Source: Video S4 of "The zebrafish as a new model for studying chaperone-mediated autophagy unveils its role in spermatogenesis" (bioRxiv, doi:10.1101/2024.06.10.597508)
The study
The authors build zebrafish tools to follow CMA, a route by which selected proteins are taken into lysosomes and degraded. They also make a CRISPR knockout of Lamp2a, the lysosomal membrane protein CMA requires, and examine testes and sperm.

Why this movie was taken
It is the Lamp2a-knockout recording for computer-assisted sperm analysis (CASA, IVOS II); Video S3 is the wild-type counterpart. Sperm were aspirated from anaesthetised adult males, diluted in HBSS and kept on ice before recording. Single panel, greyscale, with software overlays. Track colours: blue = rapid-swimming, green = medium-swimming, pink = spinning on themselves, red = static. The methods grade speed by average path velocity: fast above 100, medium 50–100, slow 10–50 (printed as mm/s, presumably µm/s). The yellow marks and the blue rectangle are not explained; the Hamilton Thorne logo is a software label. The file has 20 frames; frame interval, time since dilution and scale are not given.

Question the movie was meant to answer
How do sperm from Lamp2a-knockout males move, and how does this compare with wild-type sperm?

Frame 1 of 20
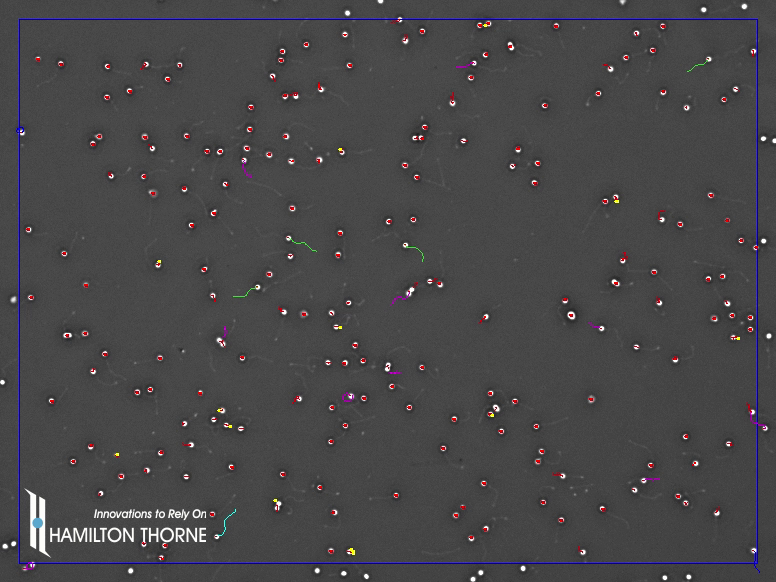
These are sperm from Lamp2a-knockout zebrafish, each a compact head with mitochondria at its base and a single flagellum; heads stand out as bright dots, and only some faint tails resolve. In fish with external fertilisation, sperm stay quiescent in seminal fluid. In zebrafish, the drop in osmolality on release into fresh water triggers dynein-driven beating, which burns ATP and normally fades within minutes. Lamp2a is needed to carry selected proteins into lysosomes, so the recording asks whether sperm formed without CMA can still swim. Any defect would probably have arisen during spermatogenesis in the testis, since mature sperm have little capacity to rebuild proteins.

The population is now mostly immotile: the software classes the great majority of well over a hundred heads as static. Four cells carry medium-speed tracks, gently curved or wavy as expected of progressive swimming. A fifth, beside the logo, has a longer track with the mark that the wild-type recording gives to its fastest swimmers, so it is probably this field's one clear rapid cell; the other rapid-class marks lie at the edge of the analysis area. About ten cells are classed as spinning, but only two of their paths form clear loops; most are short and open. Because the paths are already drawn, later frames must show actual movement. Stillness could reflect the knockout, incomplete activation in HBSS, or exhaustion, and wild-type comparison is essential.

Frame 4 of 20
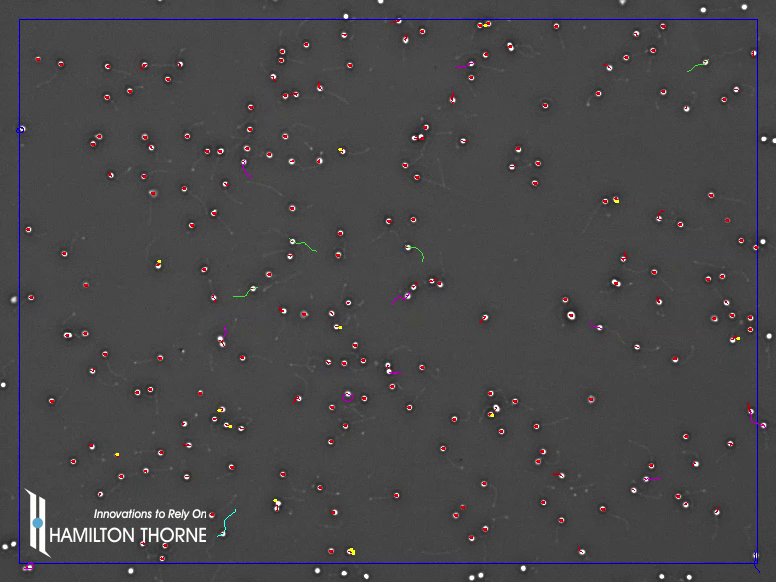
A small minority of these sperm have working flagella, and they are now swimming. The four medium-class cells each advance by about 0.7 to one head-width along their drawn paths, with similar small steps from frame to frame, so in these cells dynein is still being fuelled and the beat is coordinated enough for net propulsion. The probable rapid cell beside the logo covers about 1.4 head-widths, with its tail visibly changing shape behind it.

The spinning class is mixed: one central head and one at the lower-left corner move around small loops, while others only creep or shift sideways, suggesting weak or asymmetric beats, or tethering. A cell on the left edge, classed as rapid, is also turning in a tight circle. A few static-class heads shift slightly, so this class is not entirely motionless.

Most heads stay in place, and several visible tails hold the same curve throughout, as expected of flagella that are not beating rather than beating against an attachment. That could mean a failure to activate, ATP exhaustion or an axonemal defect; these frames cannot tell which.

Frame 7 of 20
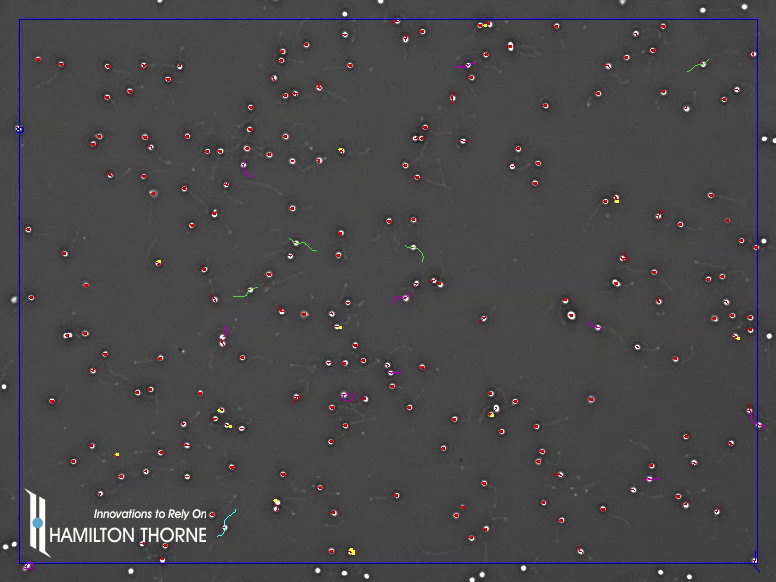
The working flagella keep driving a small minority of cells, and their motility neither clearly rises nor fades over this interval. The four medium-class sperm each continue along their paths by roughly 0.6 to one head-width, and the faster cell beside the logo by about 1.2, heading in different directions past stationary neighbours. That argues against bulk flow. At this scale viscosity prevents coasting, so steady advance means dynein is using ATP throughout.

I need to revise the spinning class: several of its cells move steadily along short, open paths. One near the lower right looks like a weak progressive swimmer, and one at the right edge now keeps pace with the medium swimmers. The central looper continues around its circle in one direction, which implies an asymmetric beat, perhaps from calcium-dependent bending (a calcium rise makes zebrafish sperm beat asymmetrically and swim in curves, PMC11178939) or contact with the glass. The left-edge cell has now turned about halfway round its own tight circle. One static-class head in the central cluster also creeps, so weak beating extends into that class.

Most other heads hold position, and none visibly starts swimming.

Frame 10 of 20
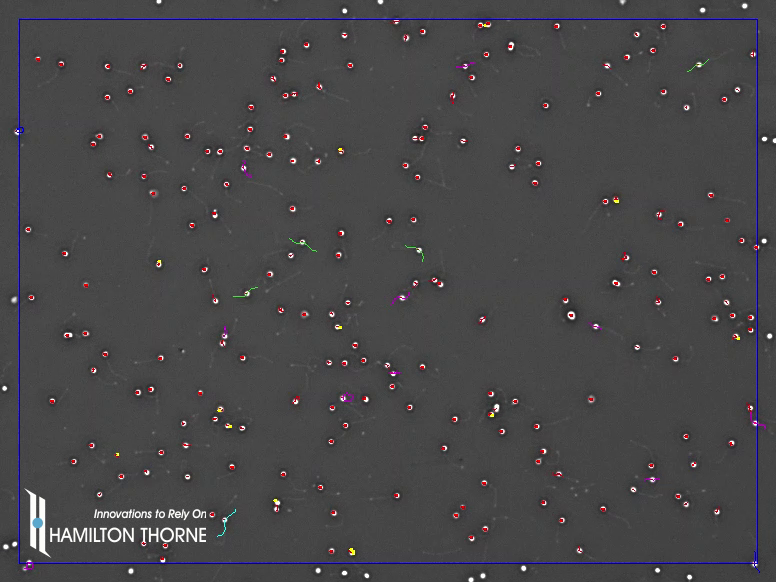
Propulsion holds up in the few active sperm, so dynein in their axonemes is still supplied with ATP and shows no fading. The four medium-class cells each advance by roughly 0.9 to 1.3 head-widths, slightly more than before, and the cell beside the logo by about 1.6. One medium cell now rounds the bend in its path while the others run straighter, so beat symmetry probably differs between cells, although contact with the glass could also steer them.

Weaker cells continue too: most open-path "spinners" cover about half to two-thirds as much ground, and the looper keeps circling in the same direction. At least two static-class heads creep steadily, so motility here looks graded rather than all-or-none.

The two edge cells marked as rapid behave differently from each other. The left-edge sperm is going round a tight circle at about the pace of a medium swimmer, so its flagellum works but yields no net progress. The one at the lower-right corner advances, now more slowly than the medium cells. Neither is evidence of fast progressive swimming. Most sperm remain still, with no visible recruitment, which leaves failed activation, exhaustion and structural defects all possible.

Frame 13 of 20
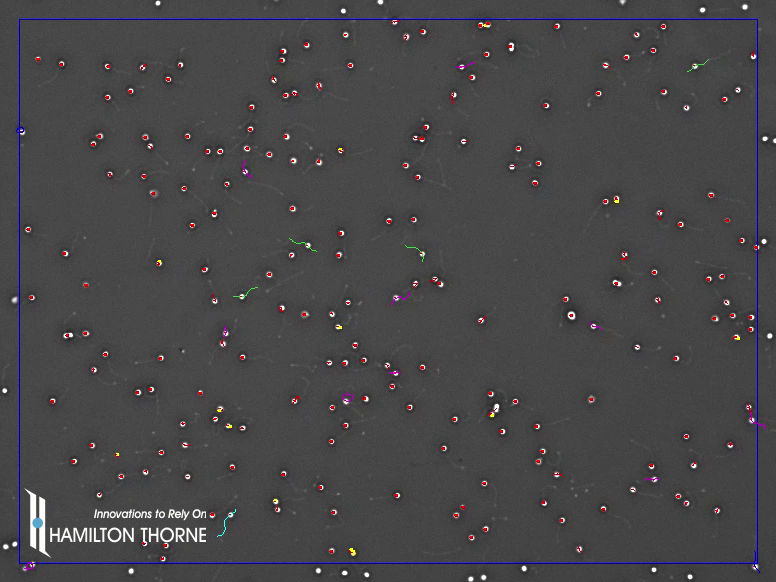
Motility stays confined to the same few sperm, whose flagella keep generating thrust. The four medium-class cells advance by roughly 0.9 to 1.3 head-widths, the cell beside the logo by about 1.6, and the looper moves from one side of its small circle round to the next. The left-edge sperm has now completed a full turn of its tighter circle. One open-path "spinner" just below the central medium swimmers now keeps pace with them, having covered less ground before. That supports a graded range of beat output rather than separate motile types. It also shows that some knockout sperm built axonemes able to drive swimming, so losing Lamp2a does not abolish flagellar assembly in every cell.

I should weaken one earlier inference: at 50–100 µm/s and a head about 3 µm wide, these steps imply that the whole recording probably lasts well under a second. Absence of fading or recruitment therefore says little about ATP exhaustion, which unfolds over tens of seconds to minutes. The still majority remains unexplained.

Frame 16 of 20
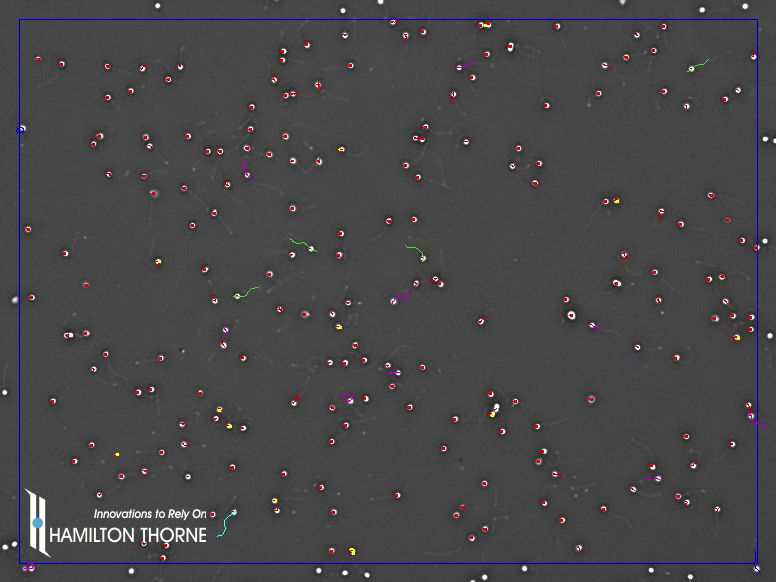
The fastest sperm in the field now loses speed: the cell beside the logo, which had been covering about 1.6 head-widths per interval, manages only about three-quarters of one. It slows as its head nears the faint tail of a still neighbour, so contact may be hindering it, though a change in its own beat is possible; over so short a time, running out of ATP is a less likely cause. The four medium-class cells do not slow in the same way and each advance a little under one head-width. The looper crosses the near side of its circle in the same direction, as a persistently asymmetric beat would produce, and several open-path "spinners" again cover similar ground.

Weak propulsion also shows among static-class sperm. One near the top centre and one left of the central cluster creep in different directions, covering about 40% to 60% of a medium swimmer's distance. Bulk drift would carry neighbours together, and Brownian motion should be smaller and less directed, so their flagella are probably generating feeble thrust. That pace could fit the 10–50 grade, for which the colour key names no separate class, so my opening use of "static" as immotile overcounts still cells.

Most sperm nevertheless hold position. Some knockout axonemes work, but mostly below rapid speed; whether Lamp2a loss causes this needs the wild-type recording.

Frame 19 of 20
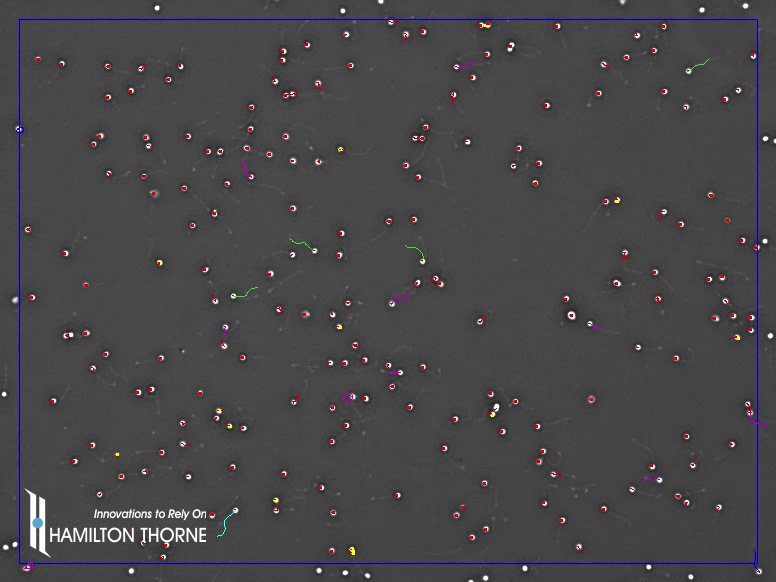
The axonemes that work in these knockout sperm keep converting ATP into thrust to the end of the recording, but one has clearly weakened as a swimmer. The sperm beside the logo advances only about half a head-width, less than a third of its earlier pace, next to the neighbour's tail. The four medium-class cells each advance by about 0.7 to 0.85 of a head-width. That is shorter than at their fastest but close to their opening pace, so it is not convincing fading. Their heads now sit at or near the ends of their drawn paths, so the tracks capture only a brief stretch of swimming.

The looper's head travels about as far as a medium swimmer's and has now almost closed its circle. The left-edge sperm moves at a similar pace and is about halfway round its second turn. Their flagella are therefore not obviously weaker; an asymmetric beat, or steering by the glass, probably costs them net progress. Several open-path "spinners" still progress outward, and the rapid-class cell at the lower-right corner moves about as far as the medium swimmers, so it is active, though not demonstrably rapid.

Most other heads stay put. Weak or absent propulsion dominates this sample, but only the wild-type recording can link that to Lamp2a loss.

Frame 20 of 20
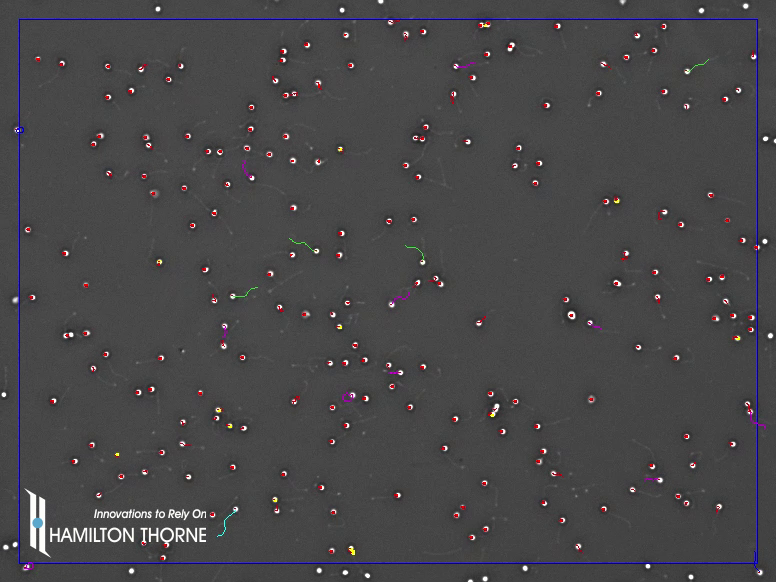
The sperm show little change over this single frame step. The four medium-class cells shift by about 0.2 to 0.4 of a head-width, close to their usual step for so short an interval, so this is no evidence of stalling. The sperm beside the logo keeps its reduced pace. None of the still sperm visibly begins to swim.

Across the recording, these Lamp2a-knockout males have made at least some axonemes that can couple dynein's ATP use to forward swimming. The central looper has closed one circle, and the left-edge and lower-left sperm have each made about one and a half turns, so in these cells thrust is present but not turned into progress. Most sperm, however, stay in place or move weakly. Possible causes include faulty flagellar or mitochondrial assembly during spermatogenesis without CMA, failed osmotic activation, or energy already spent before recording. The movie cannot separate these. Matching wild-type recordings, with equal time since dilution and several males, are needed to attribute the low motility to Lamp2a loss.

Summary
A zebrafish sperm swims when dynein, using ATP, bends its flagellum. In other studies, a fall in osmolality triggers this beat, which lasts only minutes. Here, most Lamp2a-knockout sperm are still or barely moving from frame 1 to frame 20: about 64% of roughly 200 tracked heads shift by less than 0.4 head-width once a slight common drift is removed. A small minority swim: four medium-class cells travel four to five head-widths and one probable rapid cell about six, in different directions, so bulk flow is not carrying them. That fastest cell drops to less than half its pace from about frame 14, close to a still neighbour's tail; the medium cells show no comparable loss. Three sperm circle: one central cell turns once, and one at the left edge and one at the lower-left corner turn about one and a half times. Several "spinning" cells and about 25 static-class cells move along short, open paths. No still cell visibly becomes a swimmer. At 50–100 µm/s these displacements suggest the recording lasts well under a second, too short to show activation or exhaustion.

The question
Partly. Most knockout sperm stay in place or creep, a few swim progressively at mostly medium speed, and only one is convincingly rapid. Frames 1, 7, 13 and 20 show this best. Some knockout sperm therefore have working axonemes. Measured the same way, wild-type Video S3 also has a still majority (about 58%), so stillness alone is not the difference. What differs is vigorous swimming: about 19% of wild-type heads travel beyond 2.6 head-widths against 6% here, and at least 13 are in the fastest class against one. Medium-class cells cover the same distance in both clips, so the knockout seems to have fewer vigorous sperm rather than a slower version of every swimmer. This is one short clip per genotype, with males, time since dilution and activation unspecified. Zebrafish sperm are reported inactive in Hank's buffer and activated by diluted Hank's (PMC6008050), so stillness in both clips may partly reflect the medium. Replicate males at matched times are needed to link the loss to Lamp2a.

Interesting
1. Motility looks graded. Several "spinning" sperm advance two to three and a half head-widths along open paths, and some static-class sperm creep one to two (frames 1–20). Creeping static-class cells occur in the wild-type clip too, at a similar proportion, so creeping is not peculiar to the knockout. Flagella may differ in beat amplitude or ATP supply. I am fairly sure of the movement, unsure of the cause. High-speed flagellar imaging with single-cell ATP measurement would test it.

2. Three sperm each keep one turning direction throughout (frames 1, 7, 13, 16, 20), and the lower-left one turns opposite to the other two. The left-edge cell is classed as rapid although it goes nowhere, so a speed class alone can hide failed progress. Circling could mean an asymmetric beat, perhaps calcium-dependent, since a calcium rise makes zebrafish sperm swim in curves (PMC11178939), or steering by the glass. The circling is clear, but three cells are few. Deeper chambers, calcium buffering and wild-type circling frequency would separate these.

3. Several still sperm keep the same tail curve, suggesting flagella at rest rather than beating against a tether. I am moderately sure, since few tails resolve. Hypo-osmotic activation would reveal quiescent cells; viability staining would identify dead ones; ATP reactivation of demembranated sperm and electron microscopy would test for axonemal defects.

